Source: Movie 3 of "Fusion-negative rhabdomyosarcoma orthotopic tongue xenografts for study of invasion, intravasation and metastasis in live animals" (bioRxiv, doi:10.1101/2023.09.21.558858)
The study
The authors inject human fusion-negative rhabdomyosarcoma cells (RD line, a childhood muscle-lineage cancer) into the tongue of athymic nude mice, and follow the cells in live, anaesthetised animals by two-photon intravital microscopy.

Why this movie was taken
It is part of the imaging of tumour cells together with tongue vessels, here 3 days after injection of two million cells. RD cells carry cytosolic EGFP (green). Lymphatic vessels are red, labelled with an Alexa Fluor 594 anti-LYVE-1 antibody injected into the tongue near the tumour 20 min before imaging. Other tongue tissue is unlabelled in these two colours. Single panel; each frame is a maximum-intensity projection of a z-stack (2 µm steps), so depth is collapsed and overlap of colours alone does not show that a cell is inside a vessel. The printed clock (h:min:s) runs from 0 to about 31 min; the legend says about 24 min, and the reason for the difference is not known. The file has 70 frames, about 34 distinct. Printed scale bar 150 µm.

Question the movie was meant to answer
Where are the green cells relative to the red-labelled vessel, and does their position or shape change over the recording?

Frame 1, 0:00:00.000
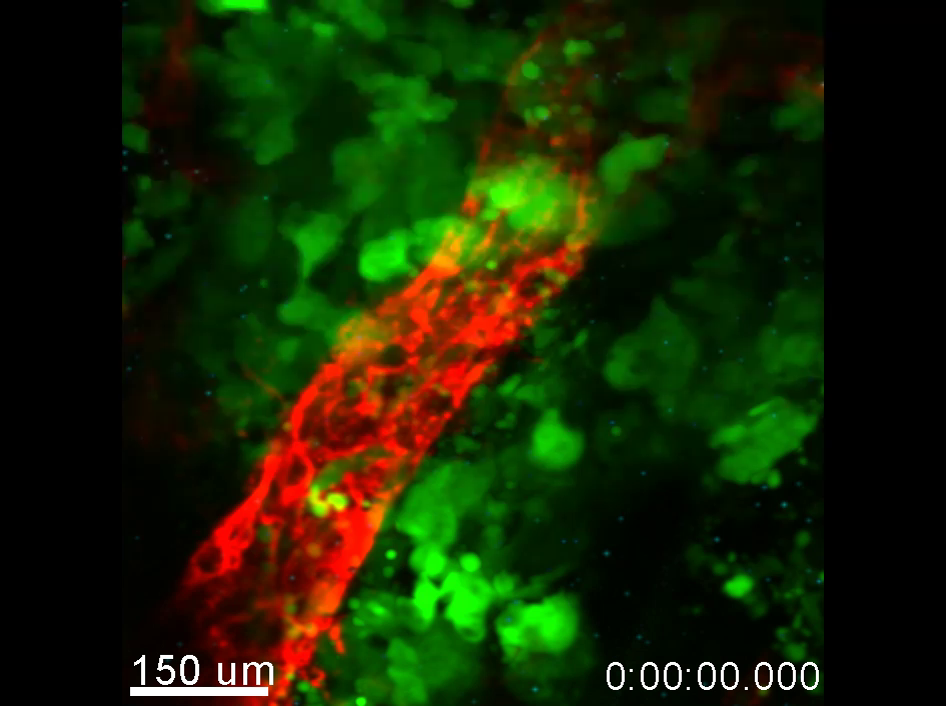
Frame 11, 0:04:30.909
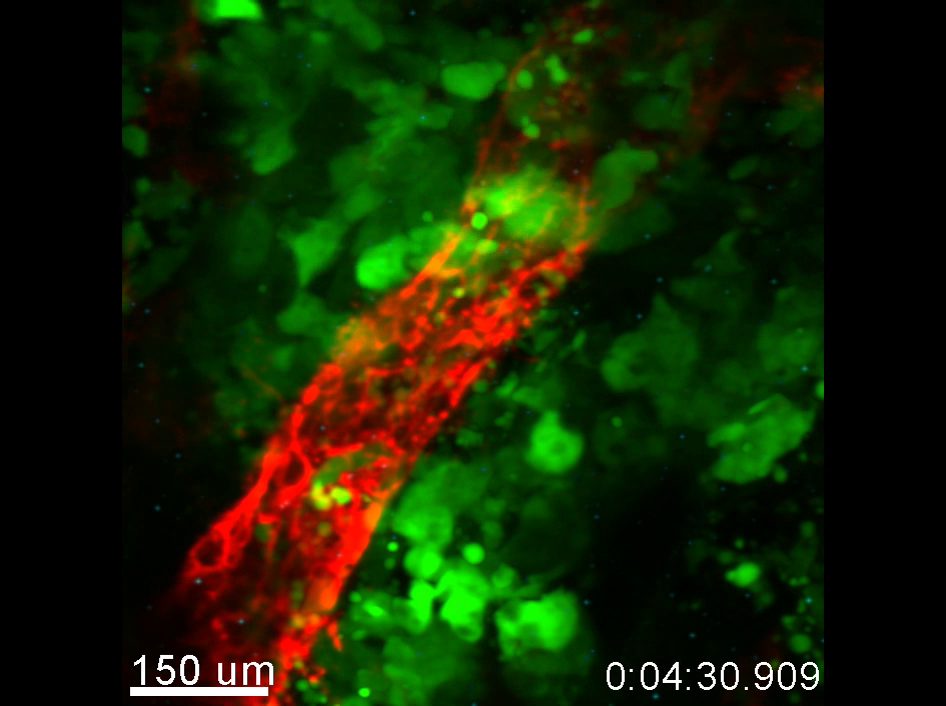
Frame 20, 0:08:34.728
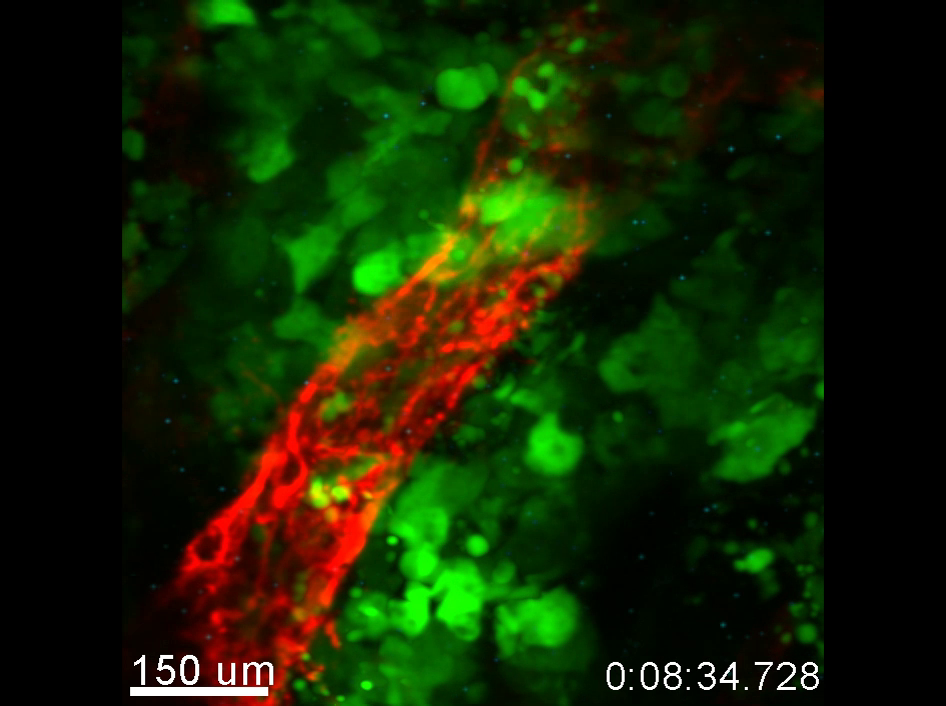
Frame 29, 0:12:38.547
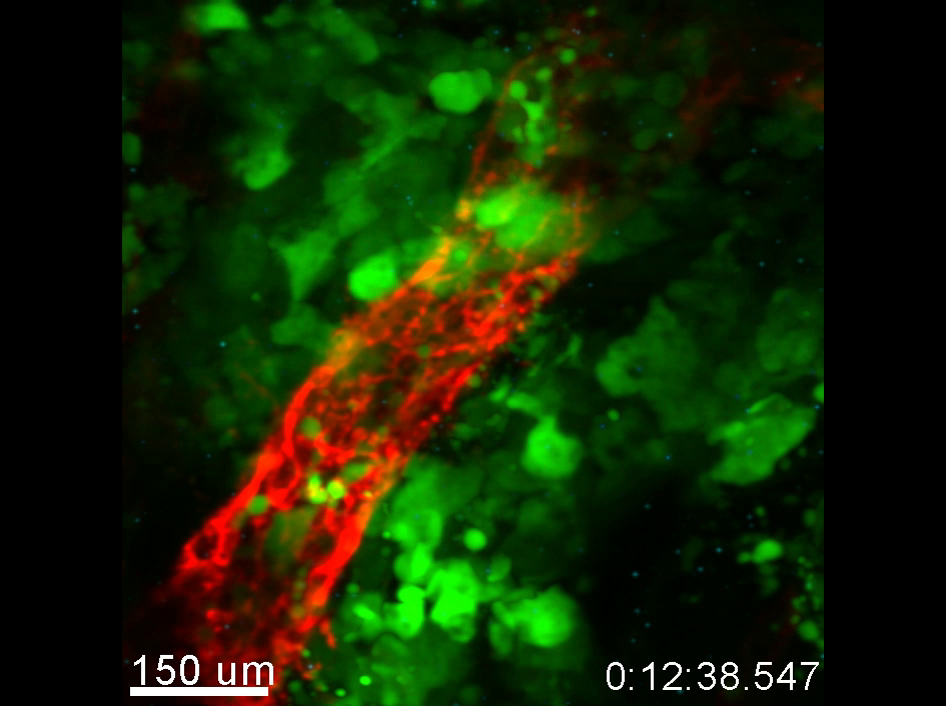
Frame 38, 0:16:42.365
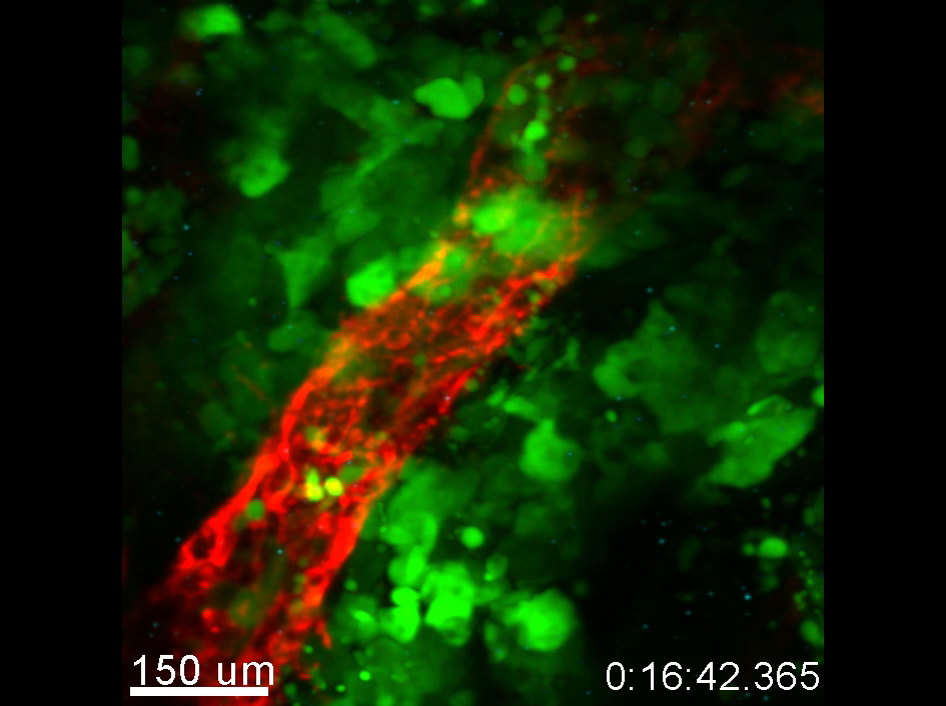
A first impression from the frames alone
An RD cell lobes past a LYVE-1 strand, is pinched there, and vanishes within about a minute. The cell sits at the wall from the start, shows a lobe on the vessel side by about 6:19-7:40 with a waist at the strand, and both parts are gone by 8:34. One image later a long dim EGFP body appears in mid-vessel. Entry of a whole tumour cell into a lymphatic, followed by immediate removal by flow, is rarely seen live. Entry and identity are inferred: the projection hides depth, and the cell could have slid out of the stack.

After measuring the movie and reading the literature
Tumour cell is carried along a lymphatic
One green muscle-cancer cell that seemed to squeeze into a lymph vessel and vanish was hidden for one image behind a bright cell group and then carried down the vessel, as the source paper already shows; a faint outer vessel edge suggests it may have been inside the vessel system from the start.

First, what could not be shown. Whether this cell crossed the vessel wall needs z sections and a junction label, which the projected movie lacks. A shared lymph surge, which I proposed in an earlier draft, failed its own test: with the followed paths removed, the trunk shows no peak of movement at the time of passage, and unmatched green spots are as common before as during it.

What is seen is one cell in one movie. Three days after injection it lies beside a wide LYVE-1-positive lymphatic. Its edge creeps left over about 6 min, it becomes bilobed with a waist at a red strand at clock 7:40 (frame 18), and it has left that place in the next distinct image.

It does not vanish. A bright cell group covers most of it in the projection. A tip shows beyond the group at frame 20, a long body lies in mid-vessel at frame 22, and lower positions follow. Fig. 7G fills the gap: at 08:18, matching frame 20, a whole cell lies in the trunk. The EGFP totals are compatible but loose: 145k before, 134-152k in mid-vessel, 242k where it overlaps a bright doublet, then 116k and 137k; the signal at the wall had also been falling before the cell left. I put same-cell transport at about 85%.

Entry is less secure. With red raised, a faint second edge lies outside the cell and curves away from the trunk. Red falls from 12-25 to 2-6 across it at four of four stations, and the edge remains after the cell leaves, so it is not green leakage. The cell may therefore already have been in a tributary or side-sector of the same lymphatic, the strand being a junction ridge or valve-like fold (about 55%). Against this, the cell looks outside the bright trunk in Fig. 7G at 00:00, and the outer edge may be another vessel at another depth. True crossing remains at about 30%.

The cell covered 112, 206 and 123 um in successive images, then slowed to 62 and 11 um. Flow is inferred. No trunk contraction was measured, and one image a minute could miss one.

The source paper already shows this journey with arrows in Fig. 7G and calls it intravasation and circulation. Leukocytes carried in collectors (PMC6440485) and simulated cells deforming near valves (PMC11141778) are parallels. Among movies opened, only Movie 4 has a lymphatic, and it shows contact alone. What is left is the outer outline: a caution about the word intravasated for this one cell.

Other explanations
1. True crossing of the wall at frames 15-20, then transport (first reader; source says intravasated). About 30%. For: lobe and waist exactly at the strand; cell outside the bright trunk at 00:00 in Fig. 7G. Against: another red edge lies farther out. No breach or junction was visible to test.
2. Cell above or below the vessel, or lost from the stack, with an unrelated body in mid-vessel. About 12%. For: projection; loose EGFP balance. Against: the frame 20 intermediate in movie and figure, and no other upstream body of that size in frame 20.
3. Drift, focus change or splice. Under 3%. Against: global drift 1.6-1.8 px per image; local red shifts at most 0.4 px; outside tissue stable.
4. A trunk-wide lymph surge as the driver. The dedicated test was negative. Only 3 of 3 deliberately followed mobile bodies sped up, and 2 were chosen by eye, so this is not claimed.

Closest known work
Nearest: the source preprint 10.1101/2023.09.21.558858 (opened in passages): same cell, same journey, called intravasation. Left as new: only the outer red outline and the caution it brings about entry.
PMC10137020 (passages): breast tumour cells infiltrating red lymphatics over 96 h; no minute-scale single-cell passage in the passages read.
PMC6440485 (passages): dendritic and T cells arrest or crawl in lymphatic capillaries and are passively carried in collectors; leukocytes.
PMC11141778 (passages): simulated cells carried by lymph deform strongly near valves; computational.
Not opened: PMC3197633, PMC5347029, PMC8533989.

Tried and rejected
Trunk-wide surge: whole-trunk change peaked at 0.096, but the peak disappeared once the tracked paths were removed, and spot loss had no peak. Limits: the mask removed 72% of the trunk; spot matching is crude. Claim withdrawn.
Trunk contraction: no width pulse at 0 of 4 stations, no local red shift above 0.4 px.
EGFP balance as proof of identity: loose, frame 24 out of line, masks overlap the bright group.
Bleed-through as source of the outline: rejected.
Drift or jerk: rejected.
Automatic small-body tracking jumped to static objects after frame 13-18.

